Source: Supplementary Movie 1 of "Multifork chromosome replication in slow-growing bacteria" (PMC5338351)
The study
The authors use time-lapse fluorescence microscopy of single cells of Mycobacterium smegmatis, a rod-shaped bacterium that grows from its poles, to follow chromosome replication through the cell cycle and ask how rounds of replication are timed.

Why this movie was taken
It is the basic description of a replisome marker. The alpha (catalytic) subunit of DNA polymerase III is fused to EYFP and expressed from its native locus. A fluorescent focus marks a replisome; its appearance and disappearance are taken as replisome assembly and disassembly. Foci look green to cyan; cell bodies appear on a blue background, probably the transmitted-light image (colours are not explained in the caption). Cells grow in a CellASIC Onix microfluidic plate, probably in rich medium at 37 °C (not stated for this movie). The square outlines are not explained. Single panel; printed clock 0 to 710 min, 72 frames, so about 10 min apart. Scale bar 5 µm.

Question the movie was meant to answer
Where are the alpha-EYFP foci in the cells, how many are there, and how do they change as cells grow and divide?

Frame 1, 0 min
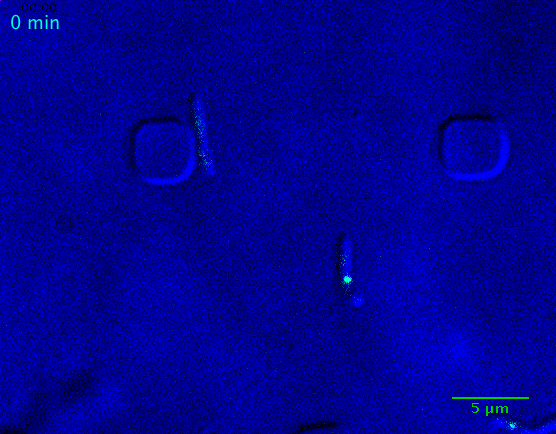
Mycobacterium smegmatis carries one circular chromosome, copied from a single origin by two replisomes that travel in opposite directions to the terminus. The alpha subunit is the polymerase that synthesises DNA within each replisome. When alpha-EYFP molecules gather at working forks they make a focus; when no forks are running they diffuse through the cytoplasm. One focus can hold both sister replisomes if they lie closer than the microscope can resolve, so focus number need not equal fork number. The rod elongates at its poles, in other work faster at the old one, and divides by a septum near the middle. The movie will test how focus assembly, splitting and loss are timed against growth and division.

The cells start out of step. The central cell, roughly 4.5 µm long, is probably replicating: most of its alpha-EYFP sits in one compact focus, off mid-cell toward one end, with little signal elsewhere. The longer cell beside the square structure (probably a chamber pillar) has only scattered signal, so it is probably between rounds, before initiation or after termination, although a focus out of the focal plane could look similar. A third cell, cut off by the field edge, also has a focus. One frame cannot tell how far any round has progressed.

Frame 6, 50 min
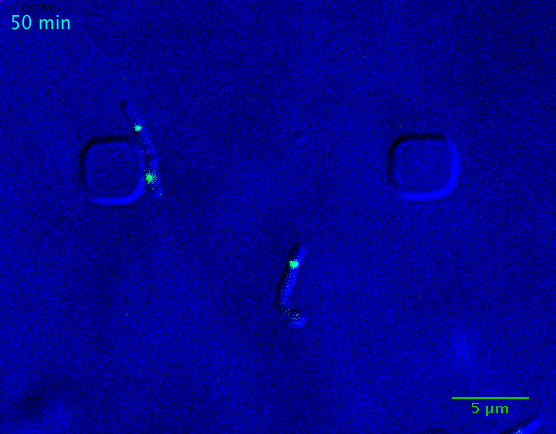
Both tracked cells pass from a gap without replisomes into new rounds of replication. The central cell was probably finishing its round at 0 min: its focus is gone by 10 min and alpha-EYFP stays dispersed through 40 min, as expected if polymerase leaves the DNA at termination. By 50 min a new focus has assembled in its longer arm, a gap of roughly 30 to 50 min.

The pillar cell, dispersed until 20 min, forms a focus in one half by 30 min and in the other only by 50 min. It therefore probably held two finished chromosomes and was in the post-termination gap, with the copies initiating about 20 min apart.

In both cells one part loses its dispersed signal as its focus forms, while the other keeps it. A shared cytoplasm would let free polymerase equalise within seconds, so a septum has probably already closed, making these sister cells still attached. Both rods lengthen throughout, so growth continues through the gap.

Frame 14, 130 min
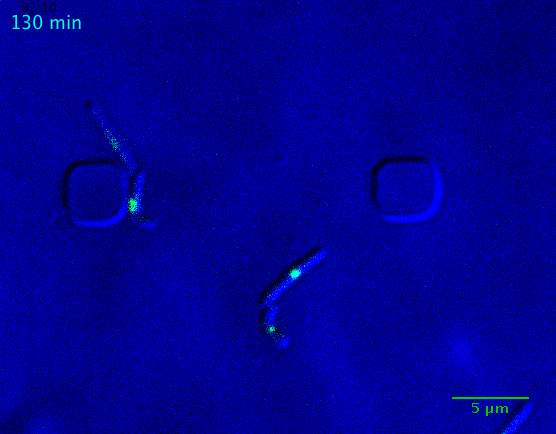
Each sister now runs its own replication programme, even as the pairs come apart. In the central pair, the shorter sister keeps alpha-EYFP dispersed through 80 min and assembles a focus by 90, about 40 min after its sister. The longer sister is still replicating at 130 min: its single focus has persisted for at least 80 min. That focus shifts from about a third of the way along the cell to near the middle, mostly because the cell lengthens between focus and outer pole. This fits faster old-pole growth, with the replicating DNA staying roughly the same distance from the new pole.

In the pillar pair, the upper sister's focus resolves into two at 100 min, probably sister replisomes moving apart. It then flickers: dispersed at 110, one compact focus again at 120, dispersed at 130. Because the focus came back within 10 min, these losses are probably dips in a continuing round, or tilting out of focus, and do not show termination. The lower sister keeps its focus.

The pillar pair shows a break at its junction by about 80-90 min and the central pair by about 110, supporting the earlier inference that septa had already closed.

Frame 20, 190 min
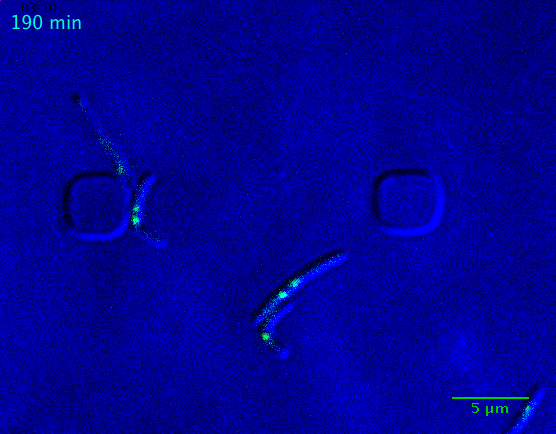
The longer central sister probably stays in one long round of replication. Its focus drops to about half strength at 150-160 min while dispersed alpha-EYFP rises, yet a compact focus remains in every frame and is bright again by 170. Some polymerase probably left the forks for a time; the shorter sister's focus stays bright at 160, which argues against simple focal drift. At 190 the focus resolves into two about 1 µm apart, most simply separated sister replisomes. In other work on this species, replisomes are split for about half of the replication time and often merge again (PMC7858621). The cell grows from about 5.5 to 7.5 µm, so growth continues throughout. The shorter sister keeps one focus and its inner end now lies alongside its sister.

The upper pillar cell's focus returns at 140 and lasts through 170. Its loss at 180 is a plausible termination after roughly 140-160 min, close to the 149 min reported for another alpha-EYFP strain (PMC6761567), although its neighbour also dims then, suggesting some focal drift. That neighbour repeatedly shows two close foci, probably replisomes separating and rejoining during an ongoing round.

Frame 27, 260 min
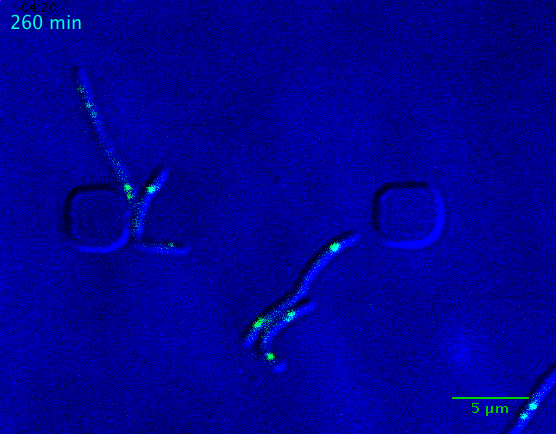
The longer central sister finishes replication, and its two daughter chromosomes start their next rounds one after the other. Its paired foci collapse to mainly one at 200 min, and by 210 alpha-EYFP is dispersed along the whole cell, ending a round of roughly 150-170 min. A replisome assembles in the outer, old-pole half by 220, and in the inner half by 230. At 220 the outer half has lost its dispersed signal while the inner half keeps it, so a septum has probably already closed; the rod then kinks at the junction by 250, only about 30 min after the first new initiation, probably as the daughters start to separate.

The shorter sister repeats the pattern: its focus of about 130-150 min is gone by 230, and its two arms gain foci at 250 and 260. The lower pillar cell also disperses at 200, then regains foci in opposite parts by 210 and 240. The upper pillar cell has weak foci toward both ends from about 200, so it has probably restarted too. Initiation thus follows soon after termination, before visible separation.

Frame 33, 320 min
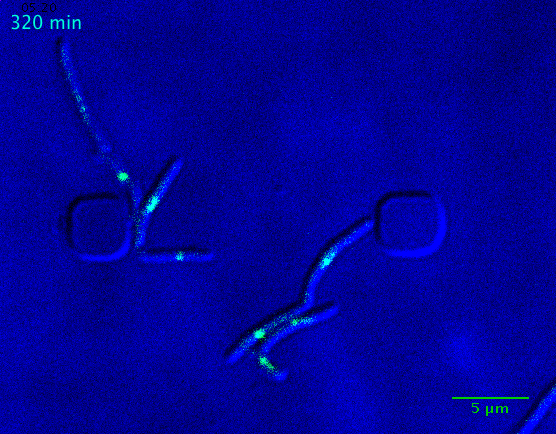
The longer central sister's two daughters keep replicating as they grow, and their replisomes move from near the outer poles toward mid-cell. In the daughter reaching the second pillar, the focus goes from about 1.7 to nearly 4 µm from the outer pole. The rod gains only about 1.5 µm, and the focus also nears the junction, so the pole growth I invoked earlier does not fully explain the shift; the chromosome probably recentres too. Its focus briefly resolves into two at 300-310 min, probably sister replisomes.

The short daughter below loses its focus at 280-290 min and regains it by 300. A 20-30 min round is implausible beside the earlier 130-150 min, so this is probably a temporary dip or focal drift, not termination. The horizontal pillar-side cell consolidates a weak focus into a bright one by 300 min.

The upper pillar cell kinks near its middle from 290 min, probably as its daughters separate. The lower daughter keeps a bright focus, while the upper one's weak focus has largely dispersed by 320.

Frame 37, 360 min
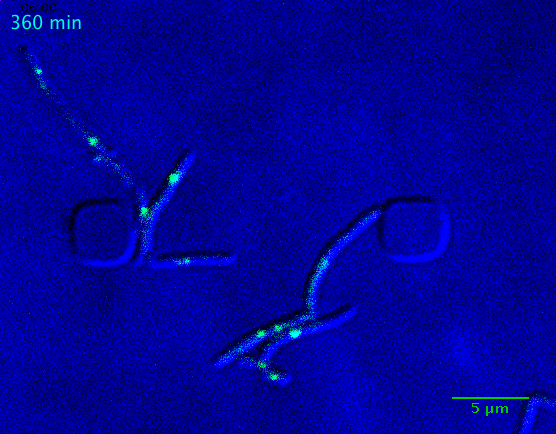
The upper pillar lineage moves into new rounds of replication as its daughters come apart at their junction. The daughter nearer the pillar loses its focus by 340 min and keeps alpha-EYFP dispersed through 360, so it has probably terminated. The outer daughter shows one mid-cell focus at 330, then one near its outer pole by 340 and another near the junction by 350. Between 5 and 6 µm separates them, too far to suggest sister replisomes, so two finished chromosomes have probably initiated about 10 min apart.

The daughter reaching the second pillar keeps a bright focus through 350, then disperses it by 360. This probably ends a round of roughly 130-150 min, though one frame is weak evidence. Its sister instead splits its focus from 330 and keeps two about 1 µm apart, as sister replisomes still copying one chromosome would.

In the upright pillar cell, two close foci at 340-350 become nearly 3 µm apart at 360. The jump could mean new initiations, but the lower focus overlaps a neighbour's tip, so its owner is uncertain.

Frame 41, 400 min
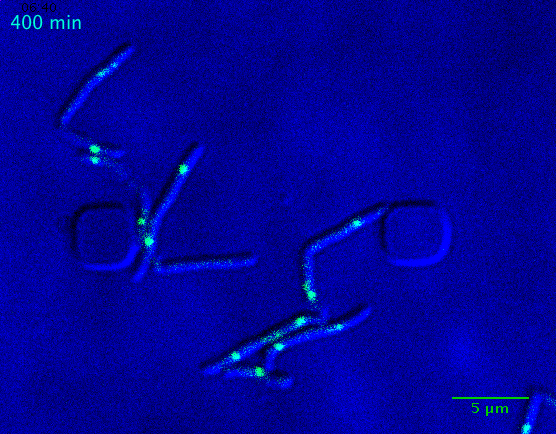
Several cells finish replication and start a new round on each daughter chromosome, with gaps of only about 10-20 min, and two rods fold abruptly soon after initiating. The daughter at the second pillar keeps alpha-EYFP dispersed at 370, supporting termination by 360. A replisome assembles in its inner half at 380, briefly resolving into two at 390, and another assembles in the outer half at 400. Its mother initiated in the outer half first, so the order is not fixed. The rod bends sharply by 400, probably as the new daughters snap apart. The outer pillar daughter does the same earlier: nearly straight at 360, it is sharply folded by 370, about 30 min after its first initiation. Daughters can therefore separate only 20-30 min into their own rounds.

The sister of the second-pillar daughter has two close foci that give way at 380 to foci about 4 µm apart, too large a jump for separating sister replisomes, so it probably terminated and reinitiated within 10 min. The short sister's upper daughter disperses at 390 and has two foci about 4 µm apart by 400. The horizontal cell disperses from 390 and has probably just terminated.

At 370 the upright pillar cell gains its own lower focus, so the one I doubted at 360 probably belonged to the neighbour's tip. That neighbour, the daughter nearer the pillar, now has a focus toward each end and has probably restarted both copies.

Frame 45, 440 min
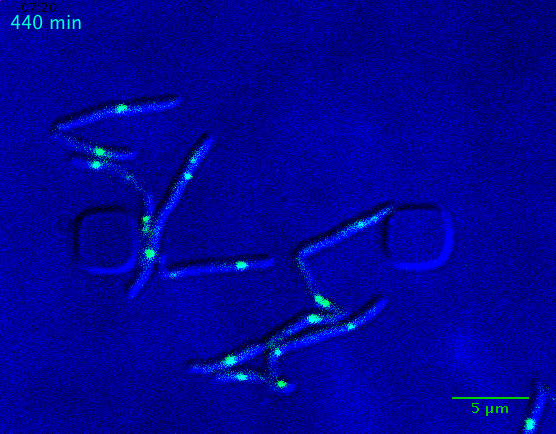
The horizontal cell and the short sister's lower daughter finish replication and start it again, but their chromosome pairs differ in synchrony. The horizontal cell assembles a bright replisome in its outer half by 410 min, whereas only a faint focus appears near its inner end by 440. If that focus persists, the two copies initiated about 30 min apart. The lower daughter keeps its focus through 420, disperses alpha-EYFP at 430 and has two foci about 2.6 µm apart at 440. Both chromosomes have therefore probably reinitiated within about 10 min of termination.

The upper arm of the outer pillar lineage is mid-round: its focus goes from about 2.5 to 3.8 µm from the outer pole while staying roughly 4.2-4.5 µm from the junction, so outer-pole growth can explain this shift. The fold at its junction, present since 370, closes further as the two daughters swing together. The upright cell's upper focus resolves into two about 1 µm apart at 440, probably sister replisomes parting.

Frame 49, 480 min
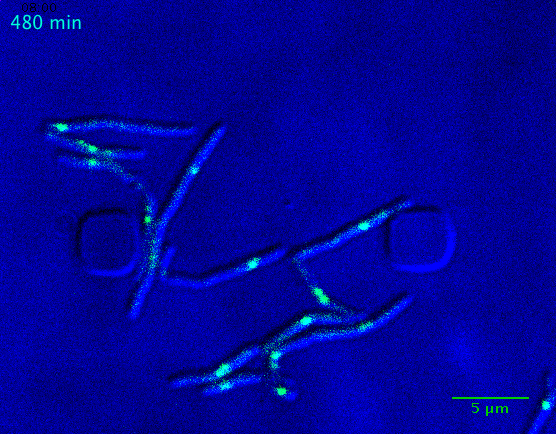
The outer pillar lineage's upper arm probably starts a new round before the old one has fully ended. Its mid-cell focus spreads at 450 min into a patch, which at 460-470 is two weak foci about 1 µm apart and by 480 is gone, so the old round lasts roughly 130-140 min from 340. A bright replisome is already working near the junction at 460 and persists through 480. For 10-20 min the rod therefore holds three foci, as overlapping rounds would give; other work finds such cells at 10-15% (PMC6761567). Polymerase lingering on an already finished chromosome could look similar. The outer half has no lasting focus of its own, so its chromosome is probably still waiting.

The upright cell's paired upper foci shrink at 470 to one weaker focus, which is stronger again by 480, while its lower focus disappears at 470-480. The horizontal cell's focus stays bright, so the whole field did not drift. Only about 100-110 min after initiation, the upper change is probably a dip in a continuing round; the lower one could be a dip or termination.

The horizontal cell bends from 460, about 50 min after its first initiation, probably as its daughters separate. Its faint inner focus has not stabilised, so the 30 min stagger I suggested is unconfirmed. Cells around the second pillar mostly continue their rounds.

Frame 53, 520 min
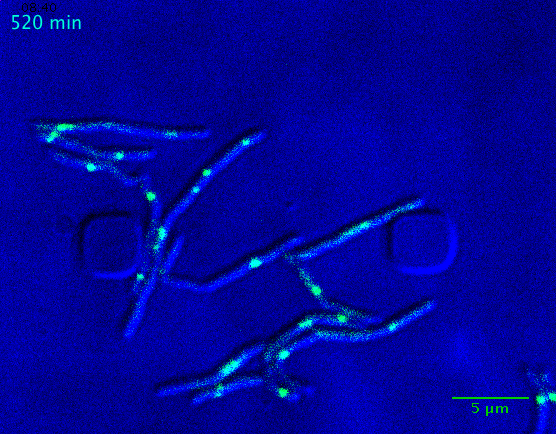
The outer pillar lineage completes a staggered start in one arm and begins new rounds in the other. The upper arm's outer half assembles a replisome at 490 min and keeps it through 520, supporting my reading that this chromosome was waiting. It starts about 30 min after the copy near the junction. The lower arm disperses alpha-EYFP at 500, then by 510 has foci near the fold and toward its other end, over 4 µm apart at 520, so it probably terminated and reinitiated both copies within about 10 min.

In the upright cell, the focus that dipped at 470 resolves into two about 1.3 µm apart by 520, probably sister replisomes of the same continuing round. A third focus appears near the outer pole at 520 while this pair is still bright. One copy of the origin region may therefore have initiated again before the old round ended, the second possible overlap in this movie.

The outer daughter at the second pillar stretches its focus at 510-520 into an elongated patch with two maxima about 1 µm apart, probably sister replisomes parting while the round continues. Its sister's paired foci merge to one by 520, also consistent with ongoing replication.

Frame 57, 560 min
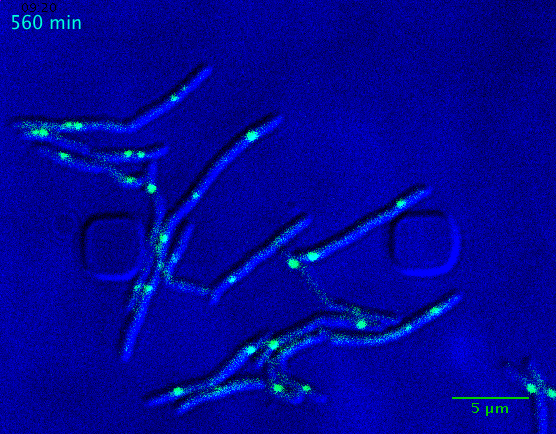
The outer daughter at the second pillar ends its round and restarts both chromosomes. It keeps two close foci through 540 min, so the round lasted about 140-150 min. A replisome assembles near its inner end by 550 and in its outer half by 560. Its sister disperses alpha-EYFP at 530, then by 540 has one focus near their junction and another about 4 µm away, so both of its copies have probably restarted within 10 min.

The upright cell is different: its outer-pole focus, seen from 520, strengthens while the paired foci fade at 530 and are gone by 540, so one copy may have reinitiated 10-20 min before the old round finished. That old round, begun at about 360, would have lasted roughly 170-180 min. An inner focus appears only at 560.

The horizontal cell's outer daughter ends a round of about 130-140 min by 550 and forms an inner focus at 560. The outer pillar lineage's upper arm bends sharply from 550, probably as daughters separate about 90 min after its first initiation.

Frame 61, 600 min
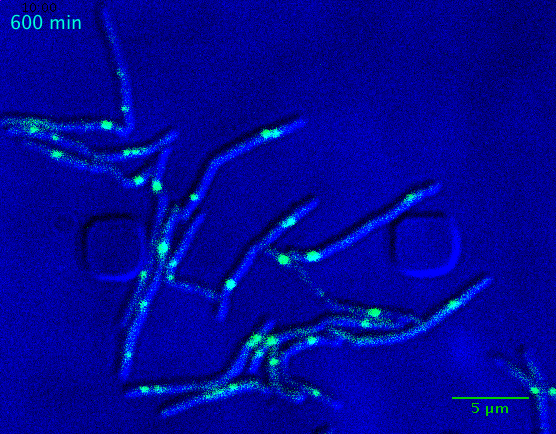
The upright cell's two daughters probably start to separate while each copies its own chromosome. Its inner focus persists from 560 min, confirming that this chromosome initiated about 40 min after the outer one, and the outer focus resolves into two by 600, probably sister replisomes. The rod stays smoothly curved through 590, then bends abruptly between the foci by 600. Separation therefore follows the first initiation by about 80 min, and the snap takes under 10 min.

The horizontal cell's outer daughter completes its pair of starts: its outer half assembles a lasting replisome by 570, only 10 min after the inner half.

In the outer pillar lineage, the upper arm's outer daughter swings round the fold and disperses alpha-EYFP by 580, with two weak foci by 600. Termination and restart would make a round of only about 90 min, so tilting out of focus may contribute. Its sister gains a focus near the fold at 590 before its older focus disappears at 600, possibly overlapping rounds.

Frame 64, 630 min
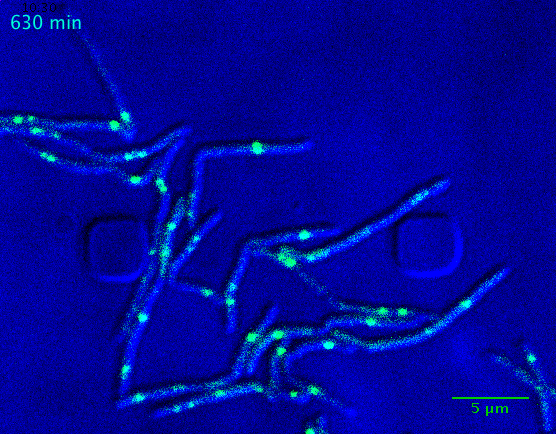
A second rod begins to snap apart while both its daughters copy their chromosomes. The horizontal cell's outer daughter, only slightly curved at 610 min, bends sharply between its two foci by 620, about 60 min after its first initiation. Other rods in this colony folded anywhere from 20-30 min (370, 400) to 80-90 min after theirs, so initiation and separation are only loosely coupled. Its inner daughter's focus resolves into two about 1 µm apart at 630, probably sister replisomes. The inner half of the original horizontal cell gains a new focus at 620 and keeps it at 630.

The upright cell folds to almost a right angle by 620. Its outer daughter's paired foci merge into one, as expected of an ongoing round. Its inner daughter's focus weakens at 610 and stays patchy; termination after 50 min is implausible, so this is probably a dip or tilting out of focus.

The outer daughter at the second pillar spreads its inner focus by 630, only 80 min after initiation, so I would not call termination yet.

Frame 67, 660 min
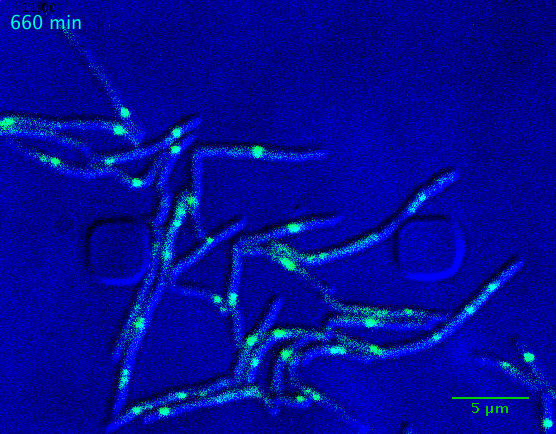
Rods at both ends of the colony finish replication and restart, while others stay mid-round. Of the two crossing rods above the first pillar, one loses its patchy mid-cell signal and assembles a replisome in its outer arm at 650 min and in its inner arm by 660, nearly 5 µm apart. The other disperses its paired foci at 650 and has an outer focus by 660.

In the long rod below the second pillar, mostly dispersed alpha-EYFP in the inner part gathers by 650 into one clear focus, probably a new initiation. A second focus at the rod's inner tip lies where another rod overlaps it and probably belongs to that neighbour, so a paired start is not shown. The long rod's outer focus resolves into two that part to about 2 µm, probably sister replisomes. A rod between this one and the pillar loses its paired foci by 660, probably terminating.

The horizontal lineage's paired inner foci merge again, supporting an ongoing round. At the second pillar, both halves of the outer daughter turn diffuse at 640-650, then show weak foci by 660; a brief dip or focal drift remains as plausible as termination.

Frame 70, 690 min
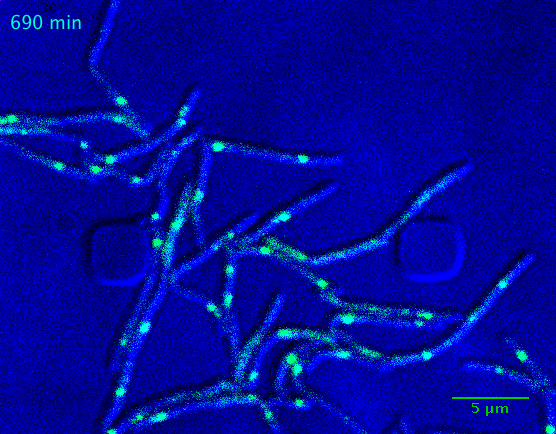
Several cells complete a round and restart on two daughter chromosomes, while another rod divides as its daughters' replisomes disassemble. The upright cell's outer daughter keeps one focus through 670 min, then by 680 has two about 5 µm apart, persisting at 690. That is too far for sister replisomes, so after roughly 150-160 min it probably terminated and reinitiated both copies within 10 min. The lower rod of the pair below the second pillar staggers its start instead: as its focus fades at 670 a replisome assembles in its outer half, and in the inner half by 680.

The outer daughter at the second pillar keeps only weak foci until 680, then disperses alpha-EYFP in both halves at 690. I now favour termination after roughly 130-140 min, though one frame is thin evidence. The rod kinks sharply between those halves by 680-690, so its daughters probably separate only around the end of their own rounds, later than the 20-90 min seen elsewhere. It lies against the pillar, which may have helped hold it straight.

The horizontal lineage's inner focus splits again by 690, consistent with ongoing replication.

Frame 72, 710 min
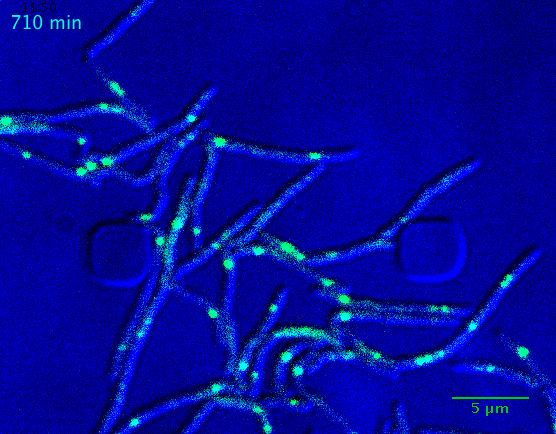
Several rounds end as the movie closes, and one division finishes. At the second pillar, the outer daughter's inner half shows its own free pole at the kink by 700 min, so its two cells are separating. Most of their alpha-EYFP stays dispersed, with only weak foci, supporting termination without yet showing firm reinitiation.

The upright cell's inner daughter loses its older focus and assembles one near its far end by 710. It has probably terminated about 140-150 min after initiating at 560, then restarted one chromosome first. The straight rod beside it disperses its focus by 710, probably terminating too.

Below the second pillar, the upper rod, which already had an outer focus at 690, gains a lasting inner focus at 700, so its two copies probably start about 10 min apart. The lower rod's own outer focus fades by 700 after only 20-30 min, too short for a round, so it is probably in a dip or out of focus, and that chromosome's start is not secure. In the long rod, one focus splits about 50 min after initiation, as sister replisomes would, but the outer pair, now about 3.7 µm apart, may be on separate chromosomes.

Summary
*M. smegmatis* copies its chromosome with polymerase that gathers at working replisomes and disperses when they come apart. The starting rods were out of step: at 0 min the central cell had one focus and the pillar cell only dispersed alpha-EYFP. Lineages then mostly repeated one cycle. A focus assembled in a daughter half, often split into two about 1 µm apart and merged again, as sister replisomes would, then vanished. The best-followed rounds lasted roughly 130-160 min, in line with 149 min reported for another alpha-EYFP strain; there the fusion is said to lengthen replication and shorten the gap (PMC6761567). Gaps were 30-50 min in the first central cell, but later often only 10-20 min. New foci then appeared one per daughter chromosome, often 3-5 µm apart, together or 10-40 min apart. In the longer central sister, replication ended by 210 min, and its halves restarted by 220 and 230. Daughters usually bent apart after that, anywhere from 20-30 min (250, 370, 400) to 80-90 min (550, 600) after the first initiation and once near the end of the round (680), so by 710 min the few founders had become a crowded colony. Rods lengthened throughout, including during gaps.

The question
The movie answers this partly: clearly for the general pattern, less so for exact timing. A newborn cell usually has one focus, set inward from the poles and often moving toward mid-cell as the cell grows (260-320 min). It may briefly resolve into two (190, 300-310, 440). The focus then disappears (210, 360), and two well-separated foci appear in the undivided rod, one in each half (260, 400, 690). Loss therefore probably marks termination, and reappearance marks initiation on the daughter chromosomes. A few rods briefly held three foci (460-470, 520-530). Temporary dips (110-130, 150-160, 470), focal drift, crossing cells and 10 min sampling blur many events, especially after 600 min. Focus number does not equal fork number.

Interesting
First, one half often loses dispersed alpha-EYFP as its focus forms while the other keeps it (30-50, 220 min). The cytoplasm has probably been divided before the daughters bend apart. In other work a septal wall-synthesis spot precedes visible invagination by about 160 min (PMC3438161), so early septum assembly is plausible. I am fairly confident; FRAP of a free fluorescent protein with a membrane dye would test it.

Second, sister chromosomes can initiate 10-40 min apart, and the outer half is not always first (220-230, 380-400, 460-490). Early septation might let each daughter reach its own initiation threshold. The stagger is well supported, its cause a guess. Pole-age labelling with origin and DnaA reporters, imaged every 1-2 min, could separate pole inheritance from chance.

Third, two rods gained a new focus toward one end while a mid-cell pair was still present, the outer pillar arm at 460-470 and the upright cell at 520-530, so rounds may occasionally overlap by 10-20 min. Other work finds overlapping rounds in 10-15% of cells (PMC6761567). Confidence is moderate, because the fading pair could be polymerase lingering on finished chromosomes. Origin and terminus markers alongside alpha-EYFP, in z-stacks, would show whether initiation precedes termination.

